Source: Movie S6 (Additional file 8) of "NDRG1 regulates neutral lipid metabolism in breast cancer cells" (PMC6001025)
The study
The authors silence or overexpress NDRG1, a stress-induced protein without a known enzyme active site, in human breast cancer cell lines and examine growth, cell shape and lipid handling.

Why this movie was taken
It is one of six live recordings of SKBR3 cells, three of control cells (Movies S1-S3) and three of NDRG1 knockdown cells (Movies S4-S6). This one is a knockdown: cells stably carry a lentiviral short hairpin RNA against NDRG1; which hairpin is not stated. Controls carry a hairpin against GFP. Cells were plated in 6-well plates, left 24 h to attach, given fresh medium and filmed at 5% CO2. Single panel, phase contrast, no fluorescent marker; grey levels reflect optical phase differences, not a specific molecule. The methods give one image every 10 min for 48 h, but the file has 413 frames, more than that would give, so the true interval or duration is uncertain. No clock or scale bar is seen in the first and last frames.

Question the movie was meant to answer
How do NDRG1 knockdown cells behave over time in shape, attachment, division and survival, for comparison with control cells?

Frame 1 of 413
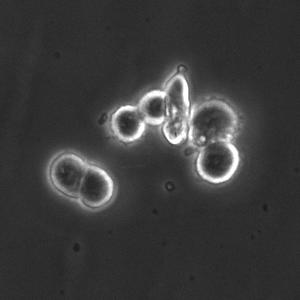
These are SKBR3 cells, a HER2-amplified human breast cancer line. In the paper's control movies most of these cells lie flat: they grip the dish, probably through integrin adhesions, spread by pushing out thin lamellae, touch their neighbours, and round up to divide. Here a hairpin RNA lowers NDRG1, a stress-induced protein with no known enzymatic activity, linked in other work to vesicle trafficking and lipid handling. The movie asks whether cells short of NDRG1 can still spread, divide and survive.

About a day after plating, most of the roughly seven cells are still poorly spread: they stand tall and round, which gives them bright phase halos, and none shows a broad flat lamella. They do hold on to each other, as a tight pair and a chain of about five. The pair may be recent daughters or simply two adhering cells; one frame cannot tell. One cell in the chain is elongated, with refractile granules at one end that could be vacuoles, lipid droplets or early damage. Its large neighbour has a rough, beaded edge, probably small blebs or short protrusions. Poor spreading at this stage sets these cells apart from most control cells, but in any one cell rounding could mean weak adhesion, mitosis or stress.

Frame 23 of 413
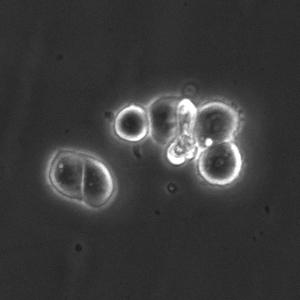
The cells are strengthening their contacts and a few are starting to spread, so NDRG1-depleted cells can still do both. In the separate pair, the notch between the cells fills in and their border becomes one straight line inside a smoother shared outline. This is compaction: adhesion widens the contact while cortical tension there probably falls. E-cadherin is unlikely to be the glue, since SKBR3 cells carry a deletion of its gene (PMC2361216); other adhesion molecules must do this. Sister cells after division would do the same, so their origin stays open. In the chain, the small cell beside the elongated one enlarges its footprint and loses much of its halo by the end, so it is flattening onto the dish. Its outer neighbour presses against it midway, then rounds up again, so that contact is not stable.

The elongated cell extends a thin process with a bulbous tip, then pulls it back as its body shortens and becomes brighter and more granular. Actomyosin contraction after the tip lost its grip would explain this. Together with the persistent granules, it makes stress or early death more likely, but the cell has not lysed. No cell divides over this interval.

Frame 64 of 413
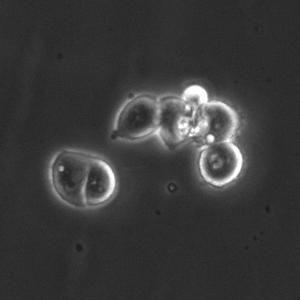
The outer cell of the chain now spreads and keeps its contact with its neighbour, so the earlier detachment was only temporary. It changes from a bright sphere to a larger, dimmer lemon shape, mostly by frame 43, and then holds it. Integrin adhesion and actin-driven protrusion probably flatten it, while the broad junction stays closed. Depleted cells can therefore still spread, though slowly and unevenly: the lowest cell of the chain stays round and does not divide.

The elongated granular cell collapses into a compact, refractile mass between its neighbours, and a smooth, bright dome swells from its upper end from about frame 52. A large bleb, where pressurised cytoplasm lifts weakened cortex, fits this and strengthens the case for death, though lysis is not visible. The adjacent cell extends a pointed flat edge past the mass, perhaps starting to extrude it.

In the pair, the border now bows from the rounder cell into the flatter one, suggesting unequal cortical tension or pressure.

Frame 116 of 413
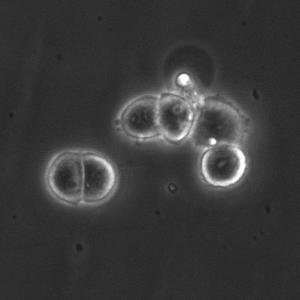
The granular cell finishes dying, and its bright dome turns into a faint balloon. The dome stays refractile to about frame 107, then loses its brightness within five frames and becomes a dim, still-rimmed sphere that widens to frame 116. Dense contents leaking out or being diluted as water enters would explain this. The granular body clears from between its neighbours by about frame 112, leaving a refractile bead and scattered granules, some over the cell beside it. This may be primary necrosis or the late stage of apoptosis; phase contrast cannot separate them.

The neighbours fill the vacated space, and the large one flattens. The other had largely withdrawn its pointed edge by frame 90, before the corpse left, so that edge probably did not drive extrusion. The outer cell pulls in its tip and shortens, yet stays flattened.

In the pair, the flatter cell's free edge breaks into dark beads at frames 83 to 90, probably small ruffles or blebs, then smooths. It rounds up afterwards and the border straightens, suggesting tension or pressure has evened out. The lowest cell stays round, and no division is visible.

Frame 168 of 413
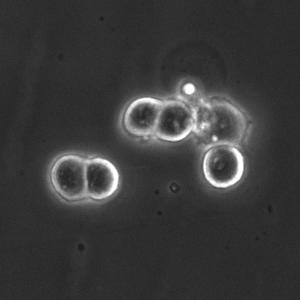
The surviving cells are reversing their earlier spreading and compaction. In both adherent couples, the separate pair and the two cells at the outer end of the chain, the cells round up, their halos brighten and the notch between them deepens. In the chain this is clearest from about frame 151, so the outer cell's spreading has not lasted. Rising actomyosin tension, weaker grip on the dish or both could cause it. The junctions persist, so adhesion between cells survives. Mitotic rounding is less likely, because partners round together and none divides. The lowest cell has stayed round throughout, too long for ordinary mitosis at the stated interval; poor attachment or arrest remains possible.

The dead cell's sphere grows about a third wider by about frame 140, fading almost to the background, then holds its size. Its membrane therefore probably still encloses enough solute to draw in water. Its granules apparently spread over the inner side of the large flat neighbour from about frame 120, interrupting the close apposition noted before. Whether that neighbour engulfs them cannot be told.

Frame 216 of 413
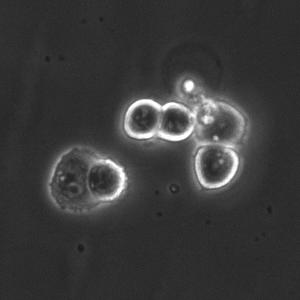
The pair stops rounding in step: one cell spreads strongly while its partner stays tall, so the reversal noted before was temporary for this cell. From about frame 192 it flattens, loses its halo and reveals internal granules and rounded bodies (nucleoli or vacuoles) as it thins. Renewed integrin grip and actin-driven protrusion probably drive this. The junction holds but bows into the flat cell again, consistent with higher tension or pressure in the round partner. By frame 216 both cells' edges turn finely scalloped; small ruffles, retraction points or early blebs are all possible.

The lowest cell finally changes shape, broadening its contact with the large neighbour from about frame 184 and briefly forming a pointed corner. It is therefore mechanically active, which weakens the idea of a static, arrested cell. The chain's outer couple instead keeps rounding, its notch deepening without separation.

The dead cell's granules gather into a tighter clump overlapping the large neighbour; engulfment remains unproven. No division is visible.

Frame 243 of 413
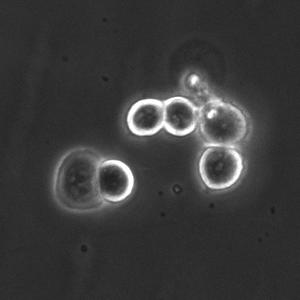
The flat cell of the pair remodels its surface, then abruptly changes shape. Dark, bead-like bumps multiply along its free edge and apparently over its surface through frame 234; by frame 239 they are gone and a smooth, pale rim surrounds the darker body. Small blebs or ruffles probably came first. The rim could be a smooth lamella, but it could also be membrane lifting off as the cell swells. Internal bodies blur, consistent with thickening, yet the dark interior argues against lysis so far. Its partner loses its scalloping by frame 221 and stays round, so that roughness was transient there. Their border straightens but holds.

In the chain, the lowest cell withdraws its corner and rounds, while the large neighbour also becomes rounder, suggesting tension is again outweighing grip on the dish. The outer couple's notch deepens without separation. The dead cell's granules condense into a compact bright body overlapping the neighbour, compatible with engulfment or surface clumping. No cell divides.

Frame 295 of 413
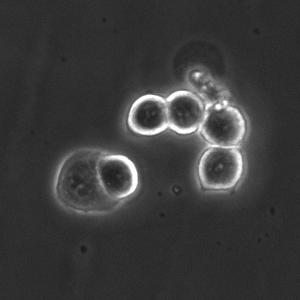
The flat cell of the pair is respreading, so it survived its abrupt shape change, and the pale rim noted at frame 239 was more likely a lamella than lifting membrane. By frame 269 its body has thinned into a broad sheet with its internal bodies visible again, and the sheet extends along one side of its round partner, perhaps partly beneath it. Their border tilts and bows into the flat cell, as before.

The lowest cell now also grips the dish. One pointed corner re-forms from about frame 252, and by frame 295 a second anchors a thin, straight-edged skirt between them, probably actin cables under tension between two adhesion sites.

Its large neighbour does the opposite, rounding and brightening by frame 295. The dead cell's bright granules shift between overlapping this cell and its edge, ending at the edge, which favours surface attachment over engulfment. The outer couple enlarges slightly, through growth or modest flattening, but stays rounded and joined. No cell divides.

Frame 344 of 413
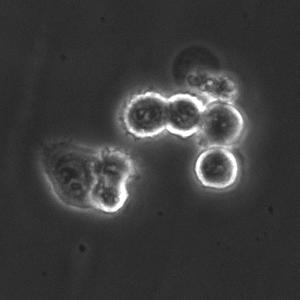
The round partner of the pair spreads, rounds up again and apparently divides, the movie's first good evidence that an NDRG1-depleted cell can complete mitosis. Its edge becomes scalloped at frame 311, and by frame 319 it is flat with internal bodies visible, so small ruffles or protrusions probably preceded spreading. It is still flat at frame 329, a bright sphere at frame 330, and fourteen frames later two similar lobes around a deep notch. Such sudden rounding, with loss of nuclear detail, fits mitotic entry; a thin bar crossing the cell at frames 340 and 341 may be a metaphase plate. An actomyosin ring then probably pinches it in two. The rough lobes could be blebbing; fragmentation is a weaker alternative. Its long earlier rounding was therefore neither mitosis nor permanent arrest.

The flat cell stays attached, becomes scalloped, then extends a ruffled sheet away from its partner. The outer couple, still rounded, turns scalloped by frame 344, perhaps preparing to spread. The lowest cell instead loses its skirt and rounds, narrowing its junction. The dead cell's granules remain outside its neighbour, further weakening engulfment.

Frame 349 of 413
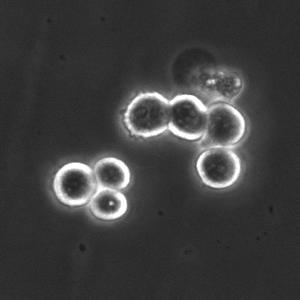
The probable division now resolves into two complete cells, which strengthens the case for cytokinesis over fragmentation. The rough lobes change unevenly: one contracts into a compact, refractile body while the other stretches smoothly beside it at frame 346. By frame 349 both are smooth-edged spheres of similar size, still touching but separated by a deep cleft. No midbody is resolved, so final abscission cannot be judged. The daughters have rounded rather than respread, and one keeps a bright granule, perhaps a vacuole or lipid droplet.

Their flat neighbour abruptly lets go of the dish. Its sheet withdraws from about frame 346, leaves small remnants at its trailing edge at frame 348, and the cell is a bright sphere one frame later. Rapid actomyosin contraction with loss of integrin grip probably drives this. Mitotic entry is possible, but rounding alongside the daughters could equally reflect a shared mechanical or environmental cue.

In the outer couple, scalloping fades, so it has not led to spreading.

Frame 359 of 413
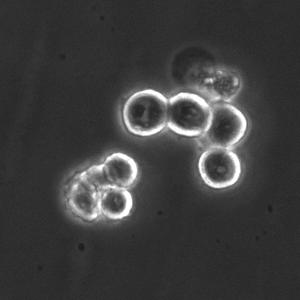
The pair's second cell now apparently divides, so its abrupt rounding was probably mitotic entry, and the shared-cue explanation I offered is weaker. It stays a smooth, bright sphere through about frame 356, elongates by frame 357 and by frame 359 has two ragged lobes along that long axis. This order fits spindle elongation in anaphase, then an actomyosin ring cleaving the cell. The roughness is probably cortical blebbing, common during cytokinesis. No chromosomes are resolved and the lobes overlap, so fragmentation remains possible until two intact daughters appear. Both cells of the original pair dividing within a few tens of frames would fit sisters in similar cell-cycle phases, though it does not prove kinship.

The earlier daughters remain rounded; the upper one briefly roughens its edge around frame 357, then smooths without spreading. The lower one's bright granule fades by frame 354.

The outermost chain cell loses its remaining scalloping and stays round. A pale bar between darker internal bodies persists there, but its identity is unclear.

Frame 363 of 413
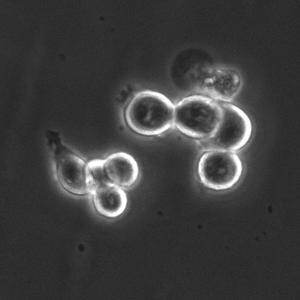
The pair's second division resolves into two intact daughters, making fragmentation unlikely: the ragged lobes become smooth, adjoining spheres by frame 360. The daughters then behave differently. The outer one, with free dish on one side, loses its halo and sends out a dark, ruffled protrusion from frame 361. By frame 362 it is flat, with a straight edge between two corners; one frame later the lower corner is gone and the cell tapers into the remaining ruffled tip. Integrin adhesion and Arp2/3-driven actin assembly probably power this spreading, while actomyosin withdraws the losing corner, leaving one front. Its sister, wedged among other cells, stays compact, so crowding may limit its spreading. The earlier daughters also remain round.

In the chain, the outermost cell's free edge roughens briefly at frame 361, smooths, then bears a small ruffled patch at frame 363. Its body tapers toward its partner as their contact narrows, suggesting traction or rising cortical tension, but the junction holds.

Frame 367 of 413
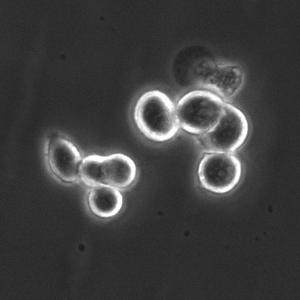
The outermost chain cell gives up its small front and rounds, probably entering mitosis. Its ruffled patch shrinks and is gone by frame 366, and its body and its partner's both lose the taper toward their junction. Because the tapers relax as the front withdraws, traction explains the earlier stretching better than cortical tension alone. At frame 366 it still shows the pale bar between dark bodies; one frame later it is a smooth, bright oval and they are gone. The bar and bodies had lasted more than twenty frames, so they were more likely an interphase nucleus with nucleoli than a metaphase plate. Their sudden loss as the cell rounds fits nuclear envelope breakdown, as in the pair's first dividing cell, although thickening could also hide them. No furrow is visible.

The spread daughter steadily loses its ruffled tip, regains a halo and narrows its contact with its sister, so actomyosin contraction is probably overtaking protrusion. That wedged sister and the upper earlier daughter become joined in a smoother shared outline, suggesting compaction between cells from different divisions.

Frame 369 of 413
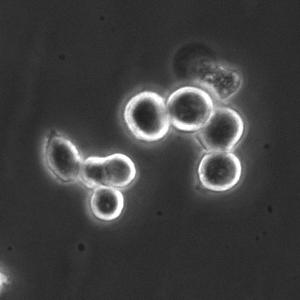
The outer couple of the chain is pulling back from the large neighbour, and its inner cell rounds into a near-sphere. At frame 367 this cell was a broad oval overlapping the large neighbour. Over the next two frames the overlap shrinks to a narrow contact and both cells shift outward together, so their mutual junction is holding better than the one they are drawing away from. Rising cortical tension in the inner cell, perhaps with a pull from its partner, would explain this. The large neighbour keeps a thin, straight-edged strip along its inner side, probably a membrane sheet or actin cable under tension.

The outermost cell becomes rounder and its halo thickens, but no furrow forms. Mitotic rounding remains possible, whereas anaphase at frame 367 is now less likely.

The spread daughter keeps its small pointed tip, so its contraction has slowed. The wedged sister's edge roughens briefly at frame 368, yet it stays joined to the upper earlier daughter.

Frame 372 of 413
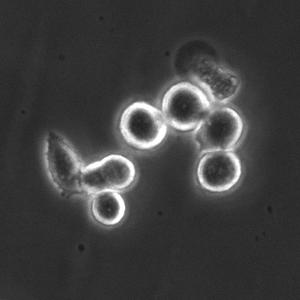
The spread daughter reverses its contraction and grips the dish again, so the slowing seen at frame 369 led into a new round of spreading. It lengthens and loses halo steadily, with its granular interior visible by frame 371. By frame 372 it is a thin crescent, keeping its pointed tip while the opposite end puts out small ruffles beside its sister. Renewed actin-driven protrusion at both ends probably stretches it. The wedged sister tapers toward it as their contact widens again, while the notch and internal border with the upper earlier daughter fade, consistent with further compaction. The lower daughter stays round.

The inner cell of the chain's outer couple becomes a smoother, darker sphere and its mottled interior is less distinct, so mitotic rounding is possible here too, though thickening alone could do this. The outermost cell swings around it, joined by a narrow, tapered contact, and still shows no furrow. The large neighbour's straight-edged strip turns ragged at frame 372, favouring an active membrane sheet over a taut cable alone.

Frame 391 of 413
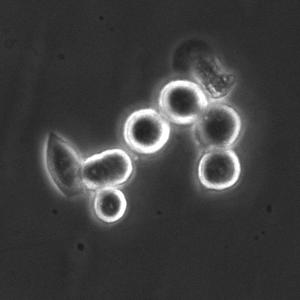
The wedged sister and the upper earlier daughter complete their compaction, while the spread daughter settles into a stable grip. The compacting cells' notch is nearly gone by frame 381, and by about frame 390 they share one smooth oval with no clear internal border. Strong adhesion with low tension at their contact would explain this; overlap is possible, and fusion cannot be excluded without a membrane marker. A faint waist returns at frame 391, which argues against fusion. The spread daughter loses its small ruffles by about frame 385 and holds a smooth crescent between two pointed ends, suggesting that protrusion has given way to tension between anchored sites. The lower daughter stays round.

In the chain, the outermost cell roughens its free edge around frames 378 to 388, then becomes a smooth sphere, having moved close to the compacted cells. It and its inner partner remain joined, with no furrow and no nuclear detail. The pair's cells cleaved about fourteen and nine frames after rounding, whereas these have been round for more than twenty. A slow mitosis fits, since a control cell of this study stayed round for about twenty frames before dividing; weak adhesion alone remains possible.

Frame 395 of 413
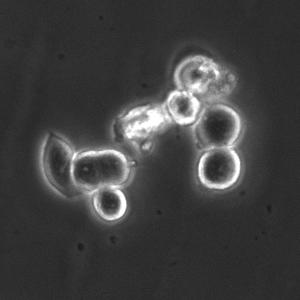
The two cells of the chain's outer couple abruptly leave their rounded state, either dividing or fragmenting in death. The outermost cell shrinks and tapers toward its partner at frame 393, splits into unequal lobes at frame 394 and becomes a bright, refractile, blebbing mass by frame 395. The inner cell elongates away from it one frame later and resolves into a small sphere and a larger body overlapping the dead cell's remains.

The changes begin about 26 and 24 frames after the two cells rounded and lost nuclear detail, so anaphase and cytokinesis after a slow mitosis fit, and the earlier divisions were also ragged before smoothing. In a control movie of this study, two touching cells divided within two frames of each other with similar coarse blebbing. However, the unequal products and the outermost cell's refractility also fit apoptotic fragmentation, possibly after a failed mitosis. Smooth, intact daughters would decide it. The large neighbour and lowest cell stay round and quiet, arguing against a culture-wide insult.

The compacted cells' shallow notch and faint internal border become clearer, making fusion unlikely, while the wedged sister broadens its contact with the spread daughter.

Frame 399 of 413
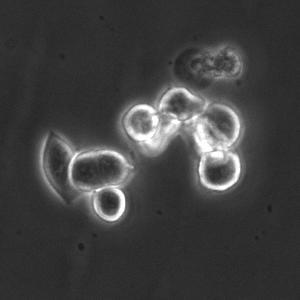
The outer couple's violent reshaping resolves largely into smooth, intact cells, which favours two late divisions over apoptotic fragmentation. Large blebs swell and retract through frame 397, and the stretched upper body draws back toward the small sphere by frame 398. One frame later there is a smooth sphere, a smooth dark-centred cell beside it, and two blurred, bright bodies, one next to the sphere and one apparently lying over the large neighbour and the top of the lowest cell. Four bodies would fit two pairs of daughters, two of them lifted out of focus, but the blurred ones could still be damaged pieces. Falling cortical contractility after cytokinesis would explain why blebbing stops.

The pull-back leaves the dead cell behind: its granules and faint sphere are free of living cells by frame 398, so the large neighbour had not engulfed them.

The compacted cells' notch shallows again while a small pointed process persists at their free end.

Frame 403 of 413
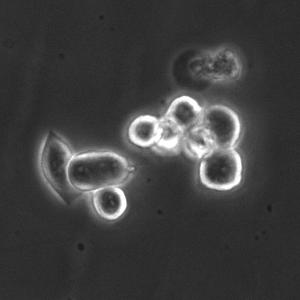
The outer couple's products draw together into a compact cluster of four rounded bodies of roughly similar size, strengthening the case for two late divisions. The body lying over the large neighbour pulls clear of the lowest cell and rounds by frame 400. At frame 401 it shows concentric rings around a dark centre, as expected of a rounded cell sitting above the focal plane. The other blurred body condenses beside the small sphere by frame 402, and the dark-centred cell loses its taper toward the large neighbour and becomes a smooth dome. Cortical tension rounding the daughters while adhesion holds them together would explain this. The two blurred bodies remain bright and mottled, so damage is not excluded, and which cells are sisters is unresolved.

The dead cell's granular mass swings away and back around its faint sphere, so it is loosely tethered and probably moved passively by fluid. The compacted cells and the spread daughter hold their shapes.

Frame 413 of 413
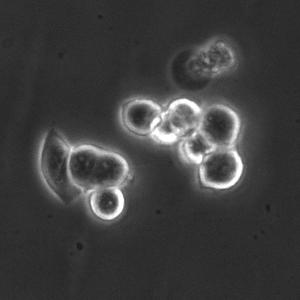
The blurred products of the outer couple look increasingly like intact cells, which strengthens the case for two late divisions. The body over the large neighbour settles into the gap beside the lowest cell, and from frame 411 it shows a dark centre and clearer rim, consistent with a cell returning toward focus. The small sphere enlarges its footprint, and its halo softens inside a thin outer rim, so it is probably starting to flatten. The upper cell roughens briefly around frame 406, then overlaps the remaining bright body, whose health stays uncertain.

The compacted cells shorten and their notch deepens late, as their small end process withdraws; rising cortical tension could make compaction reversible. The spread daughter keeps its grip.

The movie ends with probably ten living cells, consistent with seven at the start, one death and four divisions. NDRG1-depleted cells can therefore adhere, spread and divide, but only the controls can show whether their intermittent spreading is due to knockdown.

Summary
These SKBR3 cells, with NDRG1 knocked down, balance grip on the dish and on each other against cortical tension. Spreading was intermittent. The outer chain cell flattened by frame 43 and rounded again by about 158. One cell of the pair beaded its edge at 83-90, flattened from about frame 192, beaded again until about 235 and respread by 269. The elongated granular cell died between about frames 52 and 112, leaving granules and a swollen sphere.

No division was seen before frame 344. The pair's cells rounded abruptly at 330 and 349 and divided near 344 and 358. One daughter spread, while a daughter from each division compacted together by 390. The chain's outer couple, tall for much longer, lost nuclear detail at 367 and 370, reshaped violently at 393-395, probably dividing, and left four bodies by 403. The large neighbour and lowest cell never divided. Probably ten living cells remain. All six movies have 413 frames: about 69 h at 10 min each, or about 7 min each if they span 48 h.

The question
Knockdown cells can attach, spread (frames 216, 269, 372), hold neighbours and survive: six of seven starting cells lived on or divided. Two divisions are well supported (344-349 and 358-360); two more are probable (393-413), since one late product remains bright and of uncertain health. One cell died, but it already looked abnormal at frame 1. The other movies give a comparison: in the three controls most cells lie flat with nucleoli visible from the start, whereas in the three knockdowns most stand tall and round. Bright halo covers roughly 7-14% of cell area in controls and 20-26% in knockdowns. In control S1, six of seven starting cells divide, the first near frame 13; here four of seven, all after frame 340. Weaker spreading with knockdown is therefore consistent across six fields, but the hairpin is not stated, fields may have been chosen, and brightness and density differ. Slower division and the death cannot be assigned to NDRG1 loss.

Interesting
1. The outer couple stayed round without nuclear detail for about 26 and 24 frames, then divided, apparently, within a frame or two of each other. The pair took 14 and 9 frames, and five control S1 divisions about 8 to 20. Mitosis may sometimes be slow here, but overlap is large. The shared timing is not special to knockdown: two touching control cells also divided within two frames (S1, 301-303). Labelled histones in many knockdown and control cells would decide.

2. After the second division, the daughter beside free dish spread, while its wedged sister compacted with a daughter of the other division (360-390). Crowding and neighbour adhesion may set daughter shape. The difference is clear, the cause a guess. E-cadherin is an unlikely agent, because SKBR3 cells carry a deletion of its gene (PMC2361216). Micropatterned dishes and blocking other adhesion molecules could test it.

3. The dead cell's sphere swelled to about frame 140, held to about 180, then shrank by roughly a third in diameter and darkened by 359; its remains persisted uncleared to the end. Its membrane may have leaked solute or lost water after swelling, and its neighbours may engulf poorly. The size change is clear; the mechanism is uncertain. Propidium iodide, a membrane dye and labelled-corpse uptake would test both ideas.

